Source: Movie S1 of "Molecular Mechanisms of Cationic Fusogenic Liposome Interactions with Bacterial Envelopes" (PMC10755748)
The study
The authors use high-resolution microscopy to examine how positively charged liposomes made of DOPE and DOTAP (1:1 mol ratio, mean hydrodynamic diameter about 184 nm) interact with model surfaces and with Gram-negative and Gram-positive bacteria.

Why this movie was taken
It belongs to the model-membrane experiments done before live bacteria. There are no cells here. A flat bilayer made from E. coli total lipid extract is supported on glass, and liposomes are added to it. The liposomes carry the fluorescent lipid Rh-PE (rhodamine), so brightness reports where liposome lipid is; no label on the bilayer itself is mentioned. Imaging is by total internal reflection fluorescence microscopy (TIRF), focused on the bilayer plane, so the view is from above. Single grey-scale panel. The white bar at lower right is the scale bar, 5 µm. No clock is printed and the frame interval is not given in the text available.

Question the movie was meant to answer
What happens to the fluorescent lipid signal, in space and over time, when an individual liposome encounters the bilayer?

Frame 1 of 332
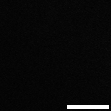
The target membrane is waiting with no detectable liposome lipid in it: the field holds only faint, uniform noise, with no Rh-PE spot or patch. The bilayer itself is presumably there but carries no reported label, so this darkness cannot show whether it is continuous or fluid.

E. coli lipid extract is mostly phosphatidylethanolamine, with phosphatidylglycerol and cardiolipin giving the sheet a net negative charge. The liposomes bring opposite charge through DOTAP, which should draw them close and help displace the water between the membranes. DOPE has a small headgroup and favours strongly curved, non-bilayer arrangements, which in other systems lowers the cost of forming the lipid stalk that begins fusion.

The experiment asks what follows contact. A liposome that only docks should stay a compact spot, because its Rh-PE remains confined. If its lipids join the bilayer, Rh-PE should diffuse outward from the contact site and thin out. Hemifusion, which merges only the facing leaflets, might release part of the dye and leave a spot behind; lipid signal alone cannot report whether contents pass through. Since TIRF excites only the first hundred or so nanometres above the glass, liposomes may already be in solution, unseen.

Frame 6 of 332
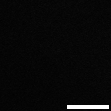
The bilayer has still received no detectable liposome lipid: through frame 6 no Rh-PE spot appears and none spreads, and the faint mottling reshuffles from frame to frame without persisting anywhere, as detector noise would. No liposome has therefore visibly docked or fused in this patch, roughly 13 µm across.

The steady darkness gives a clean baseline, so a later rise in Rh-PE can be credited to liposomes arriving rather than to dye already in the sheet. It says nothing about how readily the membranes would fuse once they touch. The limiting step at this stage is probably delivery: a particle near 184 nm diffuses slowly, and charge attraction is screened by salt to within nanometres of the surface, so DOTAP cannot pull liposomes in from far away. They may equally not have been added yet.

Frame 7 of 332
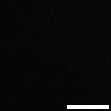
The bilayer remains free of detectable liposome lipid: between frames 6 and 7 no Rh-PE spot settles on it and no patch spreads, and the faint grains that differ between the two frames are no brighter than the background flicker. A docked liposome of this size should carry many Rh-PE molecules, so even one would probably stand out as a compact spot that stays put from frame to frame.

One further frame adds little beyond extending the baseline. The system is still at the stage before visible contact, and these frames cannot separate liposomes that are absent from liposomes diffusing above the thin illuminated layer.

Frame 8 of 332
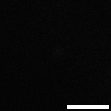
A liposome may be coming into range of the bilayer: a very faint, hazy Rh-PE signal about 1 µm across appears near the middle of the field, where frame 7 showed only noise. It is barely above the background and present in a single frame, so I would call it a candidate arrival rather than an event.

If real, its breadth is informative. A docked 184 nm liposome in focus should give a compact spot near the diffraction limit, roughly 0.3 µm wide. A dim, wider haze better fits a liposome still above the sheet, out of focus and weakly excited, or one moving during the exposure. Rh-PE already spreading through the bilayer could also look diffuse, but no bright spot preceded it, though a fast merger between frames could be missed. A sharpening, brightening spot here next would support approach and docking; disappearance would suggest noise or a passing particle.

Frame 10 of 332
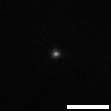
A single liposome has now reached the bilayer, or come within the thin illuminated layer just above it. The haze from frame 8 persisted and strengthened slightly in frame 9, then jumped in frame 10 to a bright Rh-PE core about 0.5 µm wide inside a dimmer halo of roughly 1.3 µm. The candidate arrival was therefore real.

TIRF excitation falls off steeply with height, so a short final descent can raise the signal abruptly. The centre also wandered by about 0.3–0.4 µm from frame 8 to frame 10, as expected for a particle still diffusing before capture. DOTAP's attraction to the anionic lipids probably acts only over the last nanometres.

The halo is ambiguous: it could be light from a particle slightly out of focus or moving, or the first Rh-PE escaping into the bilayer. If the dye was self-quenched, dilution during lipid mixing could also add brightness. Docking is likely, but fusion is not yet shown; a broadening halo as the core fades would support it.

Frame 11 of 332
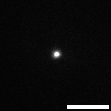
The liposome has probably settled against the bilayer and been held there. Its Rh-PE signal rises sharply within one frame to a bright spot about 0.7 µm wide, saturated over the inner 0.45 µm, while the centre shifts by less than 0.1 µm, compared with the earlier wander of 0.3–0.4 µm. Together, the brightening and near-arrest fit capture close to the glass, where TIRF excitation is strongest and DOTAP can pair with the anionic lipids. Adhesion may also flatten the liposome, bringing more of its lipid into the bright layer.

The halo brightens along with the core and is no wider relative to it. This weakens the idea that the halo in frame 10 was Rh-PE already escaping, and favours light from a particle descending into focus. A much fainter glow several micrometres wide appears in the same frame; it reaches too far in one step to be diffusing lipid, so it is probably stray light from the bright core. Early lipid mixing is not excluded: dequenching could contribute to the rise, and saturation hides the true peak. Most of the visible dye is still concentrated at the contact site.

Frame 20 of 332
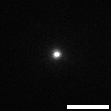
The captured liposome has probably begun passing lipid into the bilayer while keeping most of its Rh-PE at the contact site. After a short pause in frames 11–13, when the signal holds level, a faint skirt begins to grow from about frame 13–15 and reaches roughly 2.5 µm across by frame 20. The saturated core barely widens and stays where it docked, so the liposome is firmly held.

The summed fluorescence also rises by about half from frame 11 to 20 although no further liposome arrives. Lipid moving into the sheet would do this, because Rh-PE brightens as it comes nearer the glass and, if it was self-quenched, as it is diluted (both effects are described for liposomes fusing with supported bilayers, PMC8631473). Signal about 1 µm out grows 2.5-fold while the core's flank grows by only half, so optical fringes of a brightening core do not easily explain the skirt.

This is the first sign favouring lipid mixing over docking alone. A stalk or small fusion neck would let Rh-PE escape gradually; DOPE probably makes such a connection easier to form. Saturation could still hide changes in the core, and hemifusion and full fusion remain indistinguishable.

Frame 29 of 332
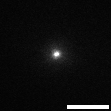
The liposome is now most likely feeding its lipid into the bilayer, and the sheet carries that lipid away. From frame 20 to 29 the faint Rh-PE skirt widens gradually from about 2.5 to 3.5–4 µm, while the saturated core shrinks slightly but stays anchored. These opposite trends argue against the skirt being only the optical fringe of the core, since such a fringe should shrink with it. Bleaching could dim the core but would not spread dye outward.

Summed fluorescence climbs by another third, to about twice its value at docking, with no new liposome. Each Rh-PE molecule probably shines more once it lies in the sheet, nearer the glass and more dilute, so this steady climb itself tracks transfer.

The skirt surrounds the site on all sides, suggesting a fluid bilayer there. Rh-PE fades with distance, as expected for lipid diffusing from a source that is still supplying it, with no sudden burst. Release is probably limited by a narrow connection, or by lipid held in an unmerged inner leaflet or additional lamellae. The frames cannot separate these, so hemifusion and full fusion both remain possible.

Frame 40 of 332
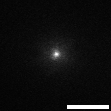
The liposome is now visibly losing Rh-PE while the bilayer around it gains it, so lipid mixing is well supported. From frame 29 to 40 the anchored core contracts gradually, and its saturated centre shrinks almost to a point. The surrounding skirt meanwhile widens to roughly 4.5–5 µm and brightens by about a fifth 1 µm from the site. Bleaching or detachment could weaken the core but would not feed a growing skirt.

Summed fluorescence keeps rising, to about 2.5 times its docking value, so the sheet gains more signal than the visible core loses. This fits dye becoming brighter as it leaves the liposome, although early saturation hides part of the core's starting signal.

The loss is steady, with no sudden collapse, which fits lipid draining through a persistent connection and then diffusing through a fluid sheet.

What the core does next is informative. A lasting remnant would suggest protected lipid, such as an unmerged inner leaflet after hemifusion or extra lamellae. Near-complete loss would favour full merger, although bleaching could mimic its final fading.

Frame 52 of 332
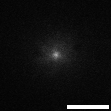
The liposome has now given up much of its remaining Rh-PE to the bilayer. From frame 40 to 52 the anchored core drops smoothly out of saturation to roughly two-thirds of the display maximum. Meanwhile the dye around it reaches about 5 µm across and becomes flatter, so the contact site stands out less from the sheet. Because the core is no longer clipped, its dimming now reports a real loss of signal there.

The sheet is still gaining: summed fluorescence rises, but more slowly than before, so supply from the liposome is easing while diffusion evens out what has already arrived. No step or burst marks the opening of a second route, so one persistent connection remains the simplest explanation. Bleaching may contribute to the core's fading, but cannot explain the spread.

Two small dark spots, each a little under 1 µm wide, now stand out in the spreading dye on nearly opposite sides of the site, about 2.3 and 2.6 µm away, with little more than half the signal around them. They may be holes or obstacles in the bilayer that Rh-PE passes around, though uneven illumination could look alike.

A central peak persists. It may be lipid not yet drained, or a protected pool such as an unmerged inner leaflet.

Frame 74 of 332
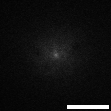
The liposome is completing the main part of its lipid transfer, and the bilayer is now mainly diluting what it has received. The anchored core fades gradually from about two-thirds to roughly 40% of the display maximum, without a step, its excess over the sheet halving about every 18 frames. Around it, the dye spreads to about 6 µm and becomes dimmer and flatter near the site.

Summed fluorescence levels off around frame 67 at about three times its docking value. The climb that marked Rh-PE entering the sheet is therefore ending: further transfer now only balances bleaching and lipid diffusing out of view.

The core has not levelled off, so a large protected lipid pool looks less likely. Slow drainage from an inner leaflet or extra lamellae remains possible, as does bleaching of a trapped remnant, so hemifusion is not ruled out.

The two dark spots, about 2.3 and 2.6 µm from the site, stay in place at the same relative depth, and a third, shallower one appears about 3.8 µm away as dye reaches it. Fixed defects or obstacles that Rh-PE diffuses around would behave this way, as would uneven illumination.

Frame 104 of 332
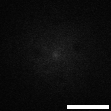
The liposome still holds a little Rh-PE, but diffusion through the bilayer now dominates. Between frames 74 and 104 the anchored core fades without a step from about 40% to roughly a quarter of the display maximum. It remains distinct, nearly twice as bright above background as the dye about 1 µm away. That surrounding dye dims and flattens as its half-height width grows from about 6 to 7 µm, and its faint outer part already runs out of the field. Dilution over a growing area would produce this, with some bleaching possible.

The core's failure to plateau further weakens the case for a large, permanently protected pool, but its fading is slowing: its excess now halves in about 25 frames. The last lipid is leaving, or bleaching, more slowly than the first. This does not separate full fusion from an unmerged inner leaflet.

The dark spots recur in the same places, about 2.3, 2.6 and 3.8 µm from the contact site. Staying put while lipid spreads around them fits fixed defects or obstacles in the supported bilayer, so the sheet is fluid but probably not perfectly continuous.

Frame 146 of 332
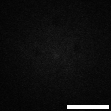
The liposome now survives as a small but definite trace of Rh-PE at its docking site, while the bilayer keeps diluting what it received. From frame 104 to 146 the core fades from about a quarter to roughly 15% of the display maximum, with no step larger than the flicker between frames. The surrounding dye also dims and flattens, and its half-height width still grows, from about 7 to 8.4 µm. Its total, extrapolated past the edge of the field, barely changes, so diffusion rather than bleaching accounts for most of this dimming.

The peak at the docking site stays compact, about 60% above the dye 1 µm away at the end of this interval. Lipid diffusing freely from a finished release should smooth into a broad mound, so a narrow peak suggests that a little Rh-PE is still held there, either draining slowly or trapped in unmerged membrane. Its excess now halves in about 40 frames, slower again. Fusion and hemifusion remain unresolved.

The dark spots about 2.3, 2.6 and 3.8 µm from the site keep their places and relative depth, strengthening the case for fixed bilayer defects or obstacles.

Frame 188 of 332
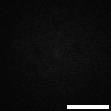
The docking site still holds a little concentrated Rh-PE while the lipid around it goes on spreading. Between frames 146 and 188 the residual peak weakens gradually from about 15% to roughly 12% of the display maximum. Single frames are noisy, but the peak recurs at the same place throughout and still stands almost 50% above the dye 1 µm away at the end. No step marks a detachment or a late burst.

The peak's fading keeps slowing, which fits a last pool that drains reluctantly; bleaching of trapped membrane would look similar, so fusion and hemifusion stay unresolved. The mound of dye widens from about 8.4 to 9.4 µm at half height and sinks by about a quarter while its estimated total hardly falls, as expected when a nearly fixed amount of lipid thins over a growing area.

The dark spots, including the pair on opposite sides of the site, remain in place and as deep relative to their surroundings as before, fitting fixed obstacles or defects.

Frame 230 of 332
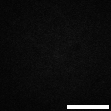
The bilayer continues to dilute the liposome's lipid, and little else changes. From frame 188 to 230 the broad Rh-PE mound sinks by about a fifth and widens from about 9.4 to 10 µm at half height, with no step and no new liposome docking in this patch.

Dilution alone could take most of it. A single-walled liposome of 184 nm has only about 0.1 µm² of membrane, so spreading it over a disc 10 µm across would leave it near 0.14% of the local area. Bleaching probably adds a smaller loss.

A weak peak persists at the docking site, about 40% above the dye 1 µm away. It comes and goes to the eye in single frames because of noise, but it is there throughout this interval, so a small remnant is still held, probably as lipid that drains very slowly or membrane that never merged. Fusion and hemifusion remain unresolved. The dark spots about 2.3, 2.6 and 3.8 µm away also stay in the same places, supporting fixed obstacles or defects in the sheet.

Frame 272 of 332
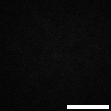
The bilayer shows only slow further dilution: from frame 230 to 272 the Rh-PE mound sinks by about a fifth, and no new liposome docks in this patch. The sheet is still clearly brighter than before the liposome arrived, most of all around the old contact site, so this is still the liposome's lipid, thinning by diffusion and probably by some bleaching. Its spread now nearly fills the field, which makes the width hard to follow.

The trace at the docking site persists through almost every frame, about 40% above the dye 1 µm away, and it is falling little faster than that dye. A small amount of Rh-PE is therefore still held there, but trapped membrane and very slow drainage predict nearly the same fading, so fusion and hemifusion stay unresolved. The dark spots about 2.3, 2.6 and 3.8 µm away keep their positions and relative depth, although single frames now show them poorly because little dye is left to outline them.

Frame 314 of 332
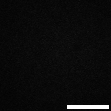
The bilayer keeps diluting this liposome's lipid ever more slowly. From frame 272 to 314 the remaining Rh-PE sinks by about a fifth, with no step and no new liposome docking here. Although dim on the display, the dye still nearly doubles the signal the field had before the liposome arrived, and it remains slightly stronger around the old contact site than toward the edges. Diffusion and bleaching probably share this loss.

The trace at the docking site is buried in the noise of some single frames but recurs in most of them, roughly 35–40% above the dye 1 µm away. Only about 1% of the core's docking brightness is left, too little to tell an unmerged remnant from slow drainage, so fusion and hemifusion stay unresolved.

The dark spots about 2.3, 2.6 and 3.8 µm from the site persist, still at little more than half the signal around them. Bilayer defects of this kind, if that is what they are, have not healed.

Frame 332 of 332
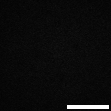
The bilayer shows little further change: from frame 314 to 332 the last Rh-PE stays broadly spread, still well above the starting background, and no second liposome docks. The trace at the docking site persists in most frames, still a third or more above the dye 1 µm away. The dark spots also remain where they first appeared, which supports fixed defects or obstacles in the sheet.

Over the whole movie, one liposome was captured, paused for a few frames, and then released its lipid gradually into a fluid bilayer while staying anchored. Summed fluorescence rose about threefold by frame 67, and the lipid then thinned mainly by diffusion, with some bleaching. The growing skirt around a shrinking core is the strongest evidence for lipid mixing rather than docking alone. Loss of about 99% of the core's brightness leans toward full merger, but the lasting trace shows that a little lipid was retained, and bleaching of an unmerged inner leaflet could also have dimmed the core. Separating fusion from hemifusion would need a contents marker or a leaflet-selective quencher.

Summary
DOTAP gives the liposome a positive charge that should draw it to the anionic *E. coli* lipid bilayer once it comes within nanometres, and DOPE probably eases formation of a lipid connection. Times are frame numbers because the interval is unknown. The bilayer held no detectable Rh-PE through frame 7. A liposome appeared as haze in frame 8, wandered while nearing the sheet, and was captured around frames 10–11. After a pause of a few frames its lipid probably began entering the bilayer, from about frame 13–15: a skirt of Rh-PE widened to about 2.5 µm by frame 20 and 5 µm by frame 52, while the anchored core shrank and left saturation. Summed fluorescence rose about threefold from docking to a peak near frame 67, with no new arrival, then declined. The spread dye reached about 7 µm at half height by frame 104 and 10 µm by frame 230. At frame 332 it was dim but still clearly above the starting background, with a small trace left at the docking site. Diffusion, with some bleaching, explains the dilution. No second liposome docked in this patch.

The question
When this liposome meets the bilayer, its Rh-PE first concentrates at one fixed spot (frames 10–13), then spreads outward through the sheet while total signal climbs and the spot shrinks and fades (frames 14–74), and finally dilutes (frames 74–332). The growing skirt around a shrinking core shows lipid mixing, because neither docking alone nor bleaching would spread dye. The threefold gain supports it: Rh-PE moving into a supported bilayer comes nearer the glass, where excitation is stronger, and may be relieved of self-quenching (PMC8631473). Saturation in frames 11–40 makes this gain approximate. The movie therefore answers clearly what happens to the lipid signal, for one liposome. It answers the mechanism only partly: full fusion and hemifusion remain unresolved, since no contents or leaflet marker was used.

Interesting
First, release is slow. The spread of the dye implies a diffusion coefficient near 0.04 µm² per frame, at which freely diffusing lipid should clear so small a spot in about one frame; instead the core's excess halved only every 18 frames at its fastest, and ever more slowly later. In SNARE-driven fusion with supported bilayers, lipid transfer is also often slower than diffusion allows, which its authors attribute to a flickering pore (PMC8631473). Here a narrow or flickering neck, an unmerged leaflet or extra lamellae could limit escape. I am confident of retention, but not of its cause. Unsaturated, timed imaging, plus cryo-EM for lamellarity, would test this.

Second, a trace stayed at the docking site to the end, about 1% of the core's docking brightness but a third or more above the dye beside it. Confidence that it is real is high; whether it is trapped, unmerged membrane or slow drainage is open. A leaflet-selective quencher or contents dye would help.

Third, two dark spots about 2.3 and 2.6 µm from the contact site, and a shallower one at 3.8 µm, appeared as dye reached them and stayed until the end with about 55–65% of the surrounding signal. They suggest fixed bilayer defects or obstacles that lipid passes around. Confidence that they are fixed is high, but uneven illumination could mimic defects. A second label in the bilayer, with photobleaching recovery or AFM, would check this.

